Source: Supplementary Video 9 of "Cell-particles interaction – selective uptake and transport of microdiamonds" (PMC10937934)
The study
The authors add 1 µm fluorescent diamond particles or 1 µm carboxylated polystyrene (latex) beads to cultured mouse embryonic fibroblasts (MEF 3T3), film the cells live or fix and stain them, and test what the motor proteins myosin-II and myosin-X do in particle uptake and transport.

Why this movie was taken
It is one of two movies of cells given latex beads while myosin-II is inhibited with blebbistatin (in the methods, 20 µM, added 45 min before the particles). Single panel: a greyscale transmitted-light view with a red fluorescence overlay; red should be the latex beads, though the colour is not explained for this movie. No cell structure is labelled. Particles settle from the medium onto the dish, so some may be out of focus. The printed clock runs from 0 to 1190 min over 120 frames, about 10 min apart; whether 0 is the moment of bead addition is not stated. Scale bar 10 µm.

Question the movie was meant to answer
How do cells with inhibited myosin-II behave towards latex beads around them over many hours?

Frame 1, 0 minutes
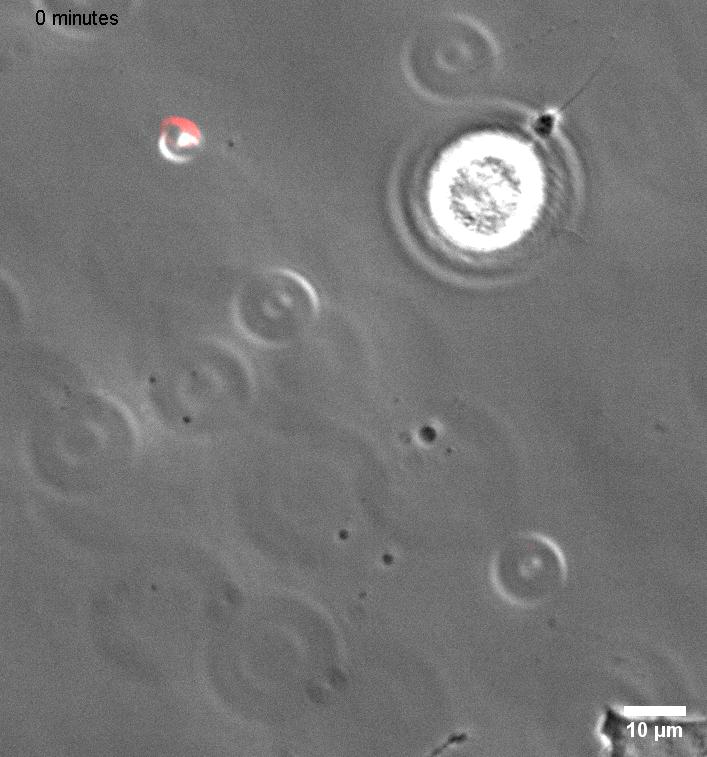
The system is a fibroblast on a dish with beads settling around it. A fibroblast normally spreads by polymerising actin at its edge and gripping the substrate through integrin adhesions, while myosin-II pulls on actin filaments to tension the cortex, mature adhesions and retract the rear. Particles that touch its surface can be bound, wrapped by actin-driven membrane and carried inward. Blebbistatin holds myosin-II in a state that binds actin weakly, removing contractile force but leaving actin assembly and other motors such as myosin-X able to work. The experiment asks which steps of bead contact, gathering and uptake survive that loss.

At the start, the one whole cell is rounded, about 18 µm across and strongly refractile, so it is tall and has little contact with the dish. Fine threads running from its side resemble retraction fibres, suggesting it was spread earlier and rounded up; mitosis, drug-weakened adhesion or poor health could explain this, and no chromosomes are resolvable to decide. Another cell's edge just enters at the lower corner. A fluorescent particle, probably a bead or small clump, lies tens of micrometres from the rounded cell, and the ringed objects are probably particles still above the focal plane. No uptake is evident yet.

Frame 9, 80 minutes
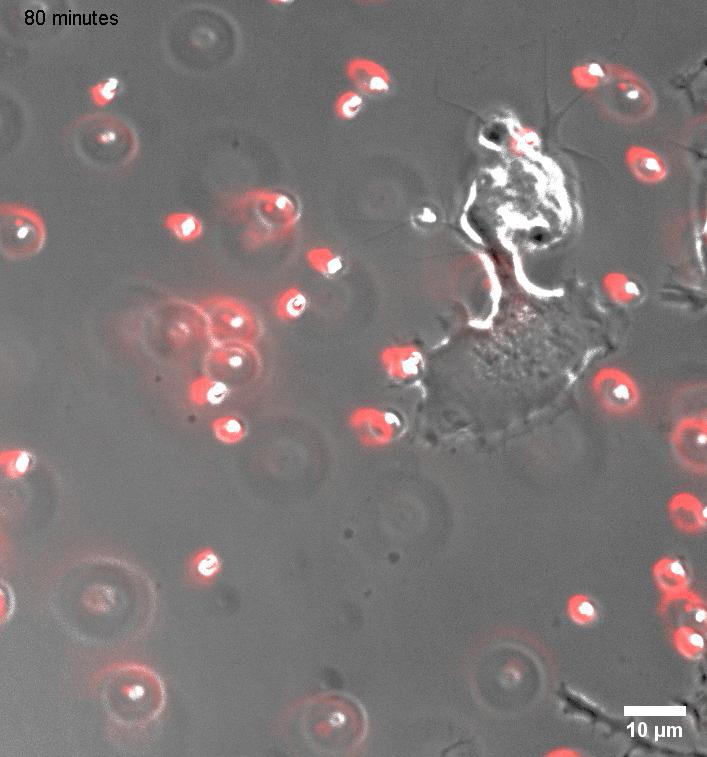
The rounded cell was in mitosis, which settles the earlier uncertainty. It elongates by 30 min, pinches at its middle by 40 min and forms two lobes by 50 min. Normally RhoA-activated myosin-II closes this furrow. Models of division allow either myosin-II contraction or outward traction by the daughters to start a furrow, with passive cortical tension helping to finish it (PMC3343096). Here both lobes are still round, with no visible lamella, while the furrow forms, and spreading starts only afterwards. Daughters crawling apart therefore explain its onset less well than residual motor activity does, although adhesion through thin fibres could still contribute.

From 70 min the lower daughter flattens, and by 80 min it has a broad, thin lamella, consistent with Arp2/3-driven actin assembly, which does not need myosin-II. Its sibling stays compact and refractile, and a neck a few micrometres wide still joins them, so abscission is not evident and the furrow could yet regress.

Far more beads are visible from 10 min on, but most change position between frames and so are probably unattached. A few overlap the daughters' edges at 80 min; contact is plausible, uptake unproven.

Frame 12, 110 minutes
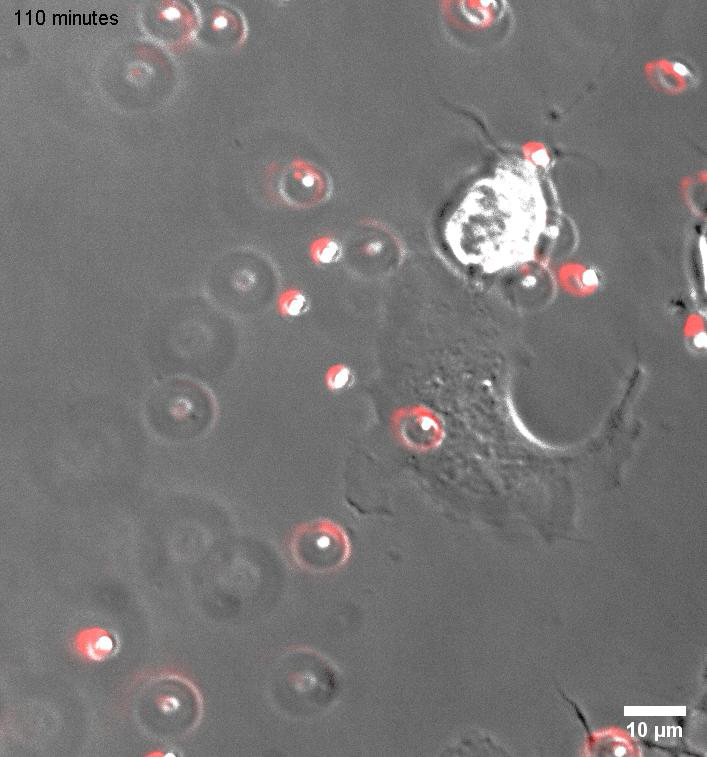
The daughters are now strongly asymmetric. The lower one has spread into a sheet roughly 45 µm across, up from about 30 µm, while its sibling stays tall and refractile. Continued spreading under blebbistatin fits actin assembly pushing the edge outward without needing myosin-II.

The sheet is irregular: by 110 min part of its right side has withdrawn into a smooth concave arc, leaving a thin arm still in place. The arm is probably held by adhesions while membrane tension or residual contractility draws in the edge between anchors; in other cells, weak myosin-II leaves such unretracted extensions.

The thick neck is gone by 90 min, but thin lamella reaches the rounded sibling, so abscission remains unproven; the division has not visibly regressed.

A bead at the top of the rounded daughter keeps its place, so it is probably bound. Beads clustered at the spread daughter's margin at 90 min are gone by 110, suggesting contact without capture. Another overlies its sheet out of focus, so uptake remains unshown.

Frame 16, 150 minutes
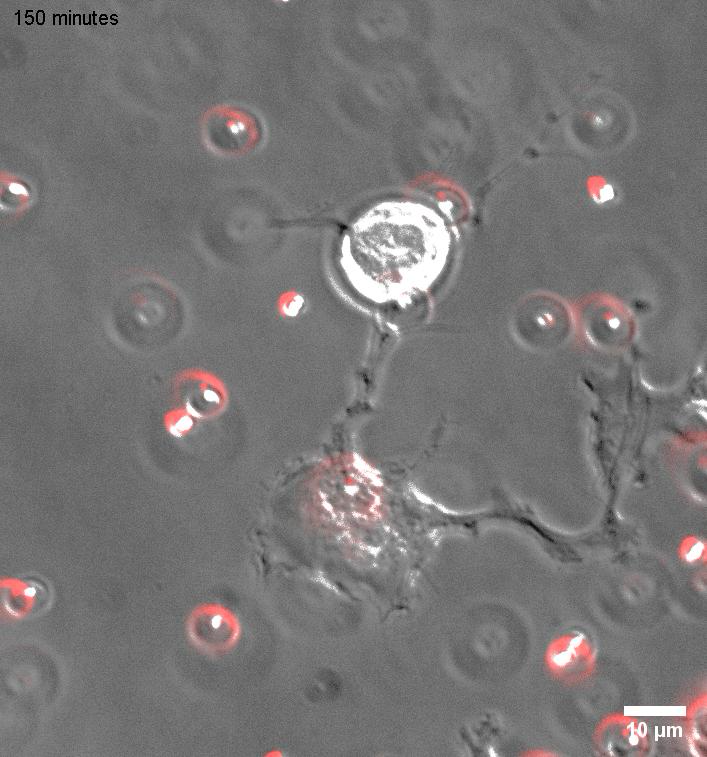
The spread daughter is losing its sheet and taking on the branched, tailed shape known from other fibroblasts with inhibited myosin-II. Its lamella still reaches its sibling at 120 min, narrows to a concave-sided band by 130, and by 150 is a strand a few micrometres wide; poor focus and illumination hide the last steps. The body, now about 25-30 µm across, thicker and more refractile, lies further from its sibling and keeps a long bent arm toward a neighbouring cell. Probably its far edge still grips and pulls while old adhesions release poorly, stretching the cell between anchors; tension or residual contractility could draw in the sheet between them. Whether the strand contains an intercellular bridge is unclear.

The sibling remains round but shifts about 15 µm, perhaps towed. The bead on its upper side moves with it, strengthening the case for binding, yet it remains peripheral. A blurred bead over the spread daughter could be above or attached, so uptake is still unproven.

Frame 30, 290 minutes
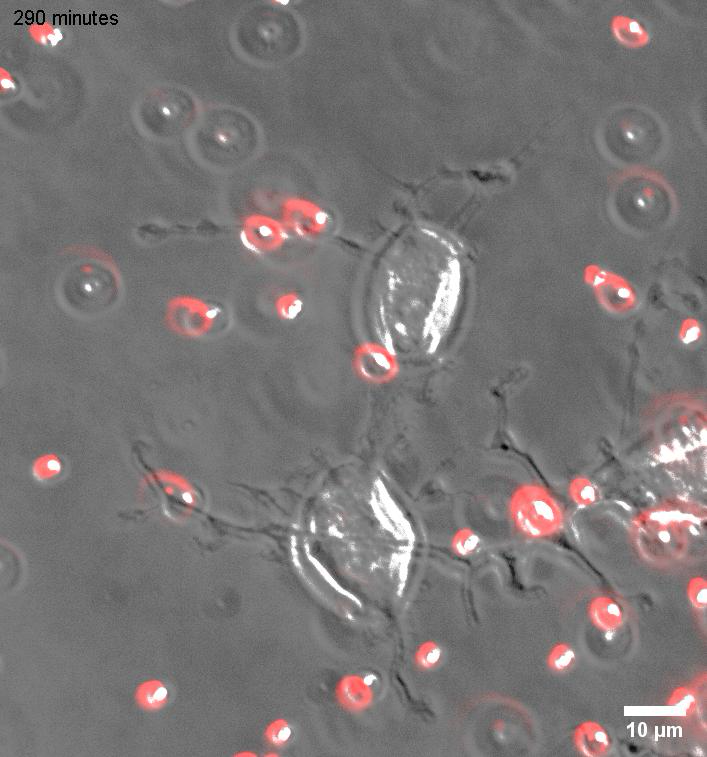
The spread daughter swaps its sheet for an arborised shape. It first flattens again, to roughly 40 µm at 170-200 min, so the sheet loss by 150 was not final. By 220 it has drawn into a thick body between long arms, and by 290 that body is about 20-25 µm across with thin, forked processes on several sides. Similar shapes in other blebbistatin-treated fibroblasts are attributed to microtubule-supported protrusions whose tails and adhesions retract poorly; that probably applies here.

The sibling stays rounded through 270 min while its anchored threads lengthen, then elongates and loses some refractility by 290, probably beginning delayed spreading. A thin strand toward the other daughter is still visible at 270, so abscission remains unresolved.

Beads gather beneath the sibling at 200 min, but their arrangement keeps changing. The bead on its upper side is also gone, so my earlier case for stable binding was too strong. One bead stays near the neighbour's arm junction from 220 to 290, suggesting attachment, but another stays equally still on bare dish. Uptake remains unshown.

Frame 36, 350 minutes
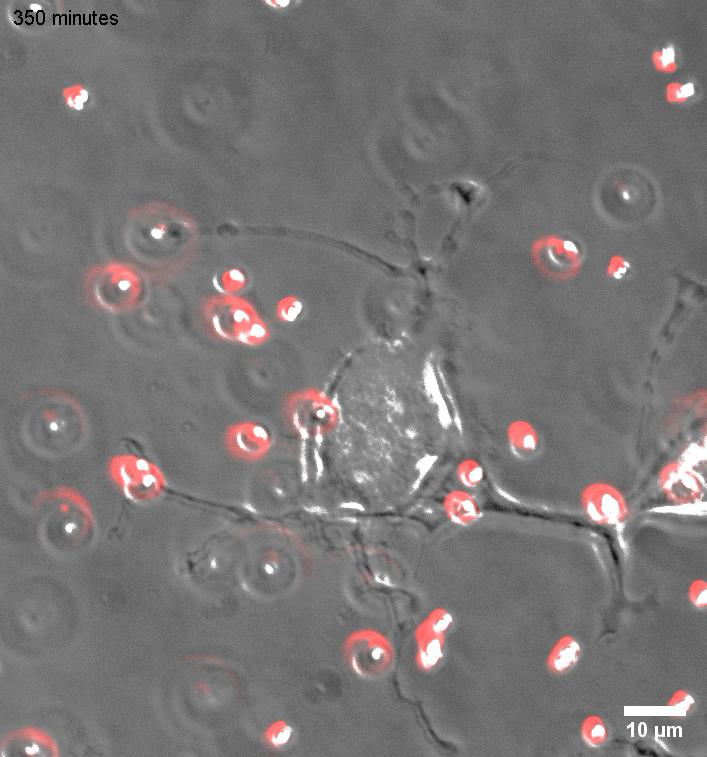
The division fails here: the daughters merge back into one body about four hours after the furrow formed. At 290 min they are separate, by 300 a broad waist joins them, and by 310 they form one rounded mass roughly 25-30 µm across, which then persists. This strongly suggests abscission never finished and the thin strand still carried a cytoplasmic bridge, which widened and let cortical and membrane tension round up the joined lobes. Fusion of separated cells, or one crawling over the other, is less likely. Binucleate cells are common when myosin-II is blocked; nuclei are not resolved here.

Both daughters' arms stay anchored and now radiate from the common body, fitting poor retraction. One lower arm merges into a thick strand to the neighbour, though continuity is unclear.

From 300 to 350 min a bead keeps to one flank, shifting with the body, so it is probably bound. Uptake is still not shown.

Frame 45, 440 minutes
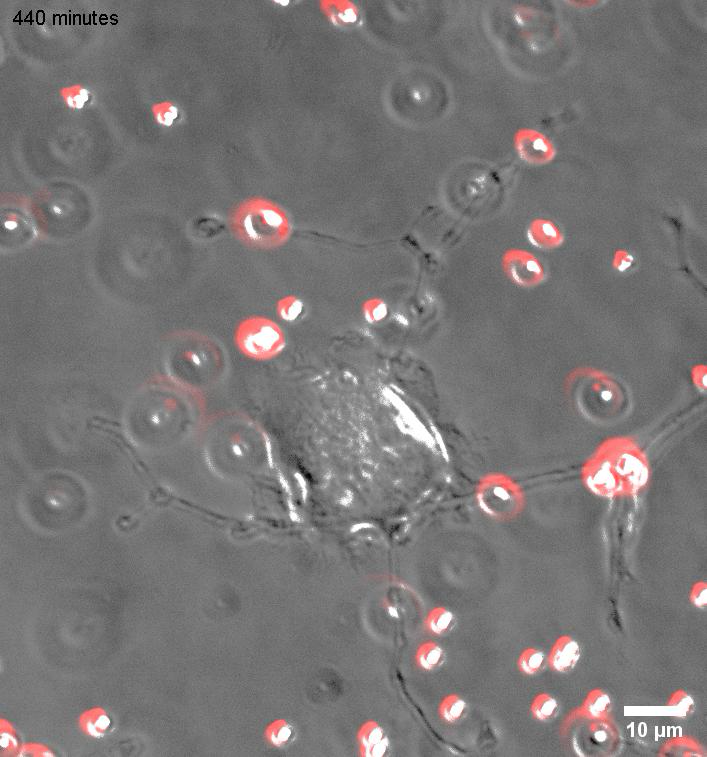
The rejoined cell stays together and begins to respread. It remains rounded and granular until about 420 min, with short protrusions fringing it by 410; by 440 it is broader, and thin, ruffled sheet extends past its thick centre. Actin assembly probably drives this without full myosin-II activity. The long arms stay anchored but look thinner and knotted, fitting poor retraction, while the neighbour's body withdraws from view, leaving its branched arm behind.

Two beads at the base of the strand toward the neighbour appear to move outward, roughly 10 µm by 420 min, and join the bead at the branch point; by 440 a cluster sits there. Outward transport, possibly by a motor such as myosin-X, is one guess; sliding with the membrane or drifting and re-sticking, or bead exchange between frames, would look similar.

The flank bead is gone by 400, so my case for binding there weakens. Bead signal over the body at 400-410 fades by 440, more consistent with a bead passing above than with uptake.

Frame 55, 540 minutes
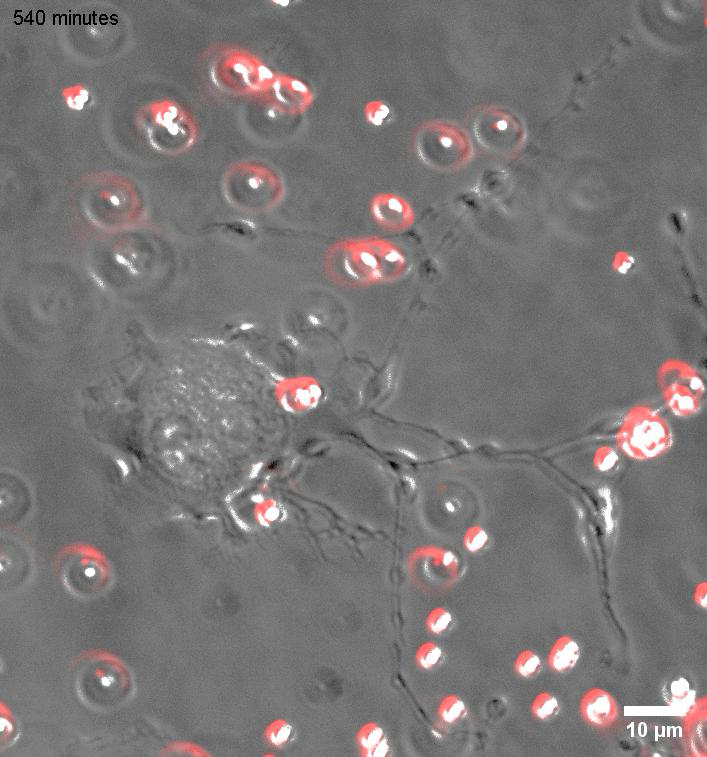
The rejoined cell travels while leaving its anchors behind. The respreading seen at 440 min is not sustained: by 460-470 the body is compact and bright-edged again. From 490 it spreads away from the strand to the neighbour, and by 540 it is flat, with its centre about 20 µm away. Actin assembly at the advancing margin probably pulls it forward, while the trailing side stretches into thin, branching processes, fitting poor rear release without full myosin-II activity. The strand's fork shifts toward the body, probably as tension redraws it. A round outline may be a nucleus; binucleation remains unresolved.

The cell also collects beads. Two beads lie still beside the trailing margin until 500 min, then shift about 9-10 µm toward it and touch at its edge by 540, while beads on bare dish do not move. The cell probably caught them and drew them in by membrane retraction or rearward actin flow; a motor is possible but untested. Another bead newly sits beside a bright membrane fold at a lower corner by 540. Engulfment is not shown for any of them.

The bead cluster at the fork persists and shifts roughly 6 µm along the neighbour's branch, away from the departing body. This strengthens attachment but does not identify a motor; strand movement could carry it.

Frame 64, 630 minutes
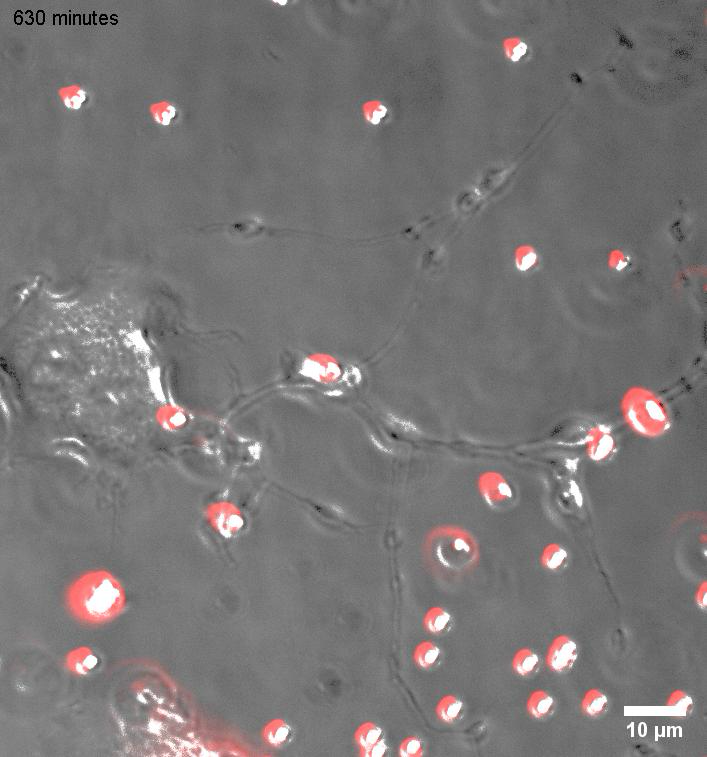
The rejoined cell keeps migrating away from its old anchors, its body travelling a further 20 µm or so while its arms stay behind. Its trailing margin forms a thick, bright wall by 580 min, then curves inward between tethers that are being drawn out into branching strands. Actin-driven advance at the opposite side probably supplies the pull; poorly releasing adhesions without full myosin-II activity would explain the tethers.

The two beads drawn to the edge by 540 min now part ways. One stays with the retreating margin through 630 min and travels about 20 µm with it, which supports binding and towing by the cell. It remains at the edge, so engulfment is still not shown. Its partner stays behind on the abandoned strand from about 570 min and ends in or on a bright swelling near the junction. The bead beside the lower membrane fold is not held by the margin; it is left on a thin tether and follows the cell by only about 7 µm, probably as the tether is pulled. The distal fork cluster thins to two beads, so lasting hold there is less certain.

A further granular cell enters at the lower border by 630 min; the bead signal along it is too diffuse to place.

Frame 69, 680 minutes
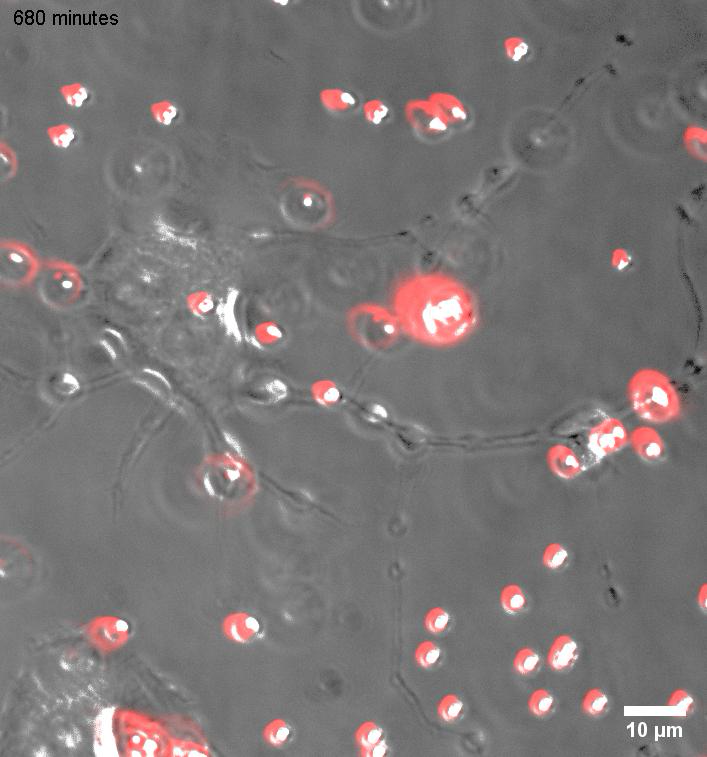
The rejoined cell reverses, its body moving roughly 20 µm back toward the strands it had been stretching. By 680 min new tethers trail from its opposite side, and the strand to the neighbour is straighter. Competing protrusions probably won on this side; elastic recoil of the anchored strand may have helped. Weak myosin-II activity would leave no stable rear.

The bead previously held at the membrane margin lies within the body outline by 650 min, then stays there in sharp focus as the cell moves. This is the strongest sign of uptake so far, but a bead riding on the dorsal surface or under the cell would look the same.

Another bead follows the strand as it shifts, supporting attachment; a swelling parts from it toward the body, so the bead was probably on that swelling's surface rather than inside it.

Near the distal junction, where beads persist, a thin side branch breaks up and leaves remnants. The lower-border cell spreads, with several beads beside a bright fold; whether they are attached is unclear.

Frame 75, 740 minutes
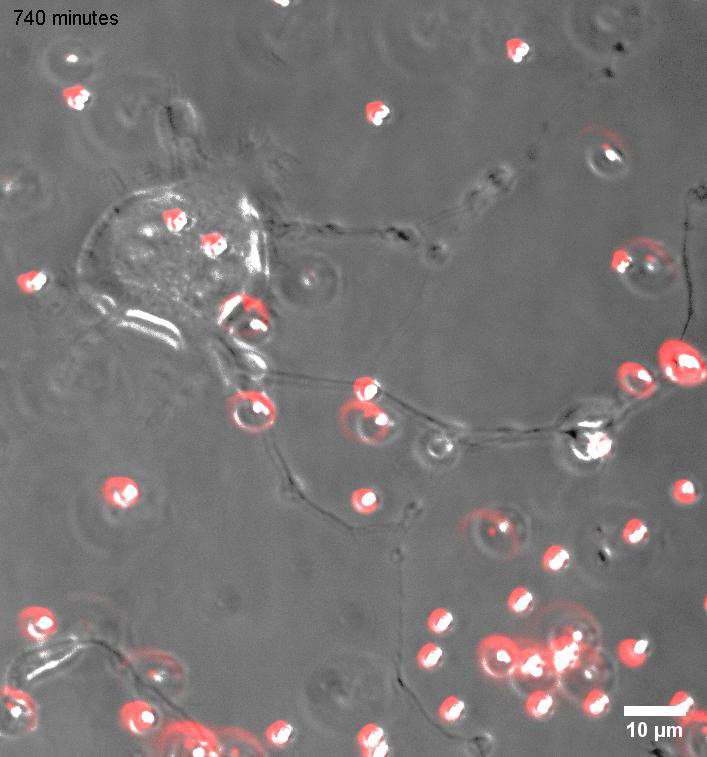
The rejoined cell draws in its sheet, then adds a bead it previously had not touched. By 700 min its body is a thick polygon with bright, inward-curving edges between taut tethers; it later rounds to about 30 µm across. Anchored arms and cortical tension probably shape it, with residual myosin-II activity possible.

A bead resting on the dish beyond its upper margin until 720 min shifts toward the cell by 730, beside faint protrusions, and lies over the body by 740, some 14 µm closer in 10 min. A protrusion probably caught it and carried it rearward by actin flow or membrane retraction; a motor is possible but untested. The first bead stays over the body as it shifts, fitting firm binding or uptake. Neither bead is shown to be internal.

Another bead follows the lower strand's base toward the body. On the neighbour's strand, a bead moves about 6 µm outward while the swelling beyond it moves farther, consistent with sliding or strand rearrangement. The lower-border cell withdraws, leaving a curved fold and tail.

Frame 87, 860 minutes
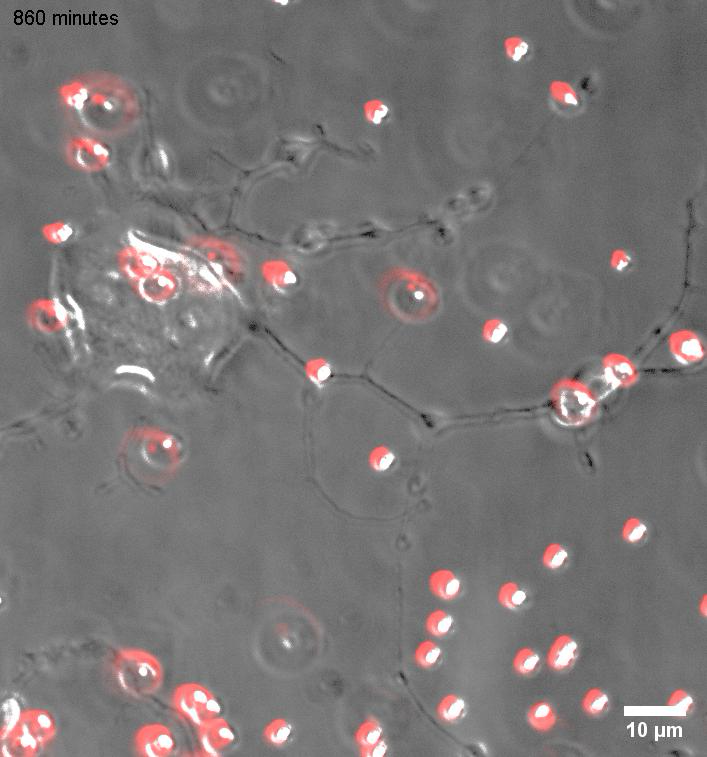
The rejoined cell is held almost in place by its own anchors. Its body rounds at 760 min, becomes a near-square by 820 with bright, inward-curving edges between corner tethers, then slackens into irregular folds by 860, about 8 µm from where it began. Branched arms lengthen behind it. Cortical and membrane tension between persistent adhesions probably set this shape, so blebbistatin evidently leaves some tension.

The two beads over the body gather: about 7 µm apart at 740, they nearly touch beside the upper fold by 800 and stay paired. Membrane retraction or actin flow may have swept them together. By 860 they are ringed while dish beads stay sharp, so they were probably lifted, which argues against lying beneath the cell but cannot separate dorsal attachment from uptake.

A bead on the strand moves about 8 µm toward the body. The strand's outer bend shifts inward too, but less, so strand remodelling explains part of this; surface transport could add the rest. The bead I placed at the lower strand's base is gone by 780, so it was probably never firmly bound.

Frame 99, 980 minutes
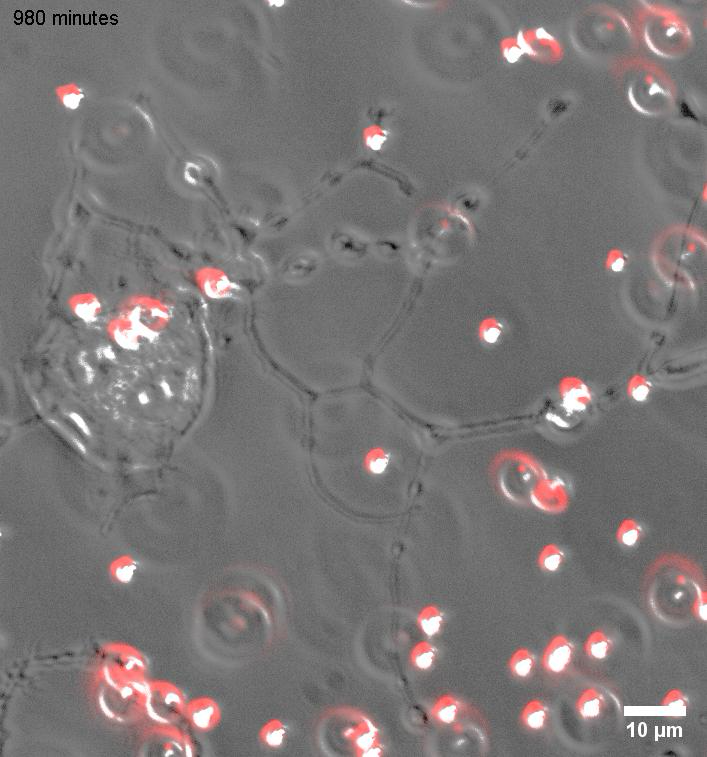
A bead on the rejoined cell's strand is brought to the cell. It moves in small steps that make bead exchange unlikely, ending about 22 µm from where it started, and the path has two parts. Until 940 min it travels about 11 µm along the strand to the body margin while the strand's outer branch points barely shift. Rearward actin or membrane flow, or local shortening near the body, probably does this; myosin-X usually walks toward protrusion tips, so it fits poorly as a direct inward motor. From 950 to 980 the bead goes another 13 µm around the cell's shoulder together with the root of the strand, which swings from the body edge to the junction of the upper arms. That second part is carriage by a remodelling strand and needs no transport along it.

The paired beads stay together over the upper body, and a third lingers at the margin opposite the strand, probably bound. Nearby beads come and go, and uptake is still unshown.

The body keeps taut, curved edges, becomes nearly triangular by 960 min, then rounds and shifts roughly 10 µm away from its upper anchors, drawing out thin tethers. A side branch on the strand now reaches the swollen upper arm, suggesting continued outgrowth, although focus may exaggerate its thickening.

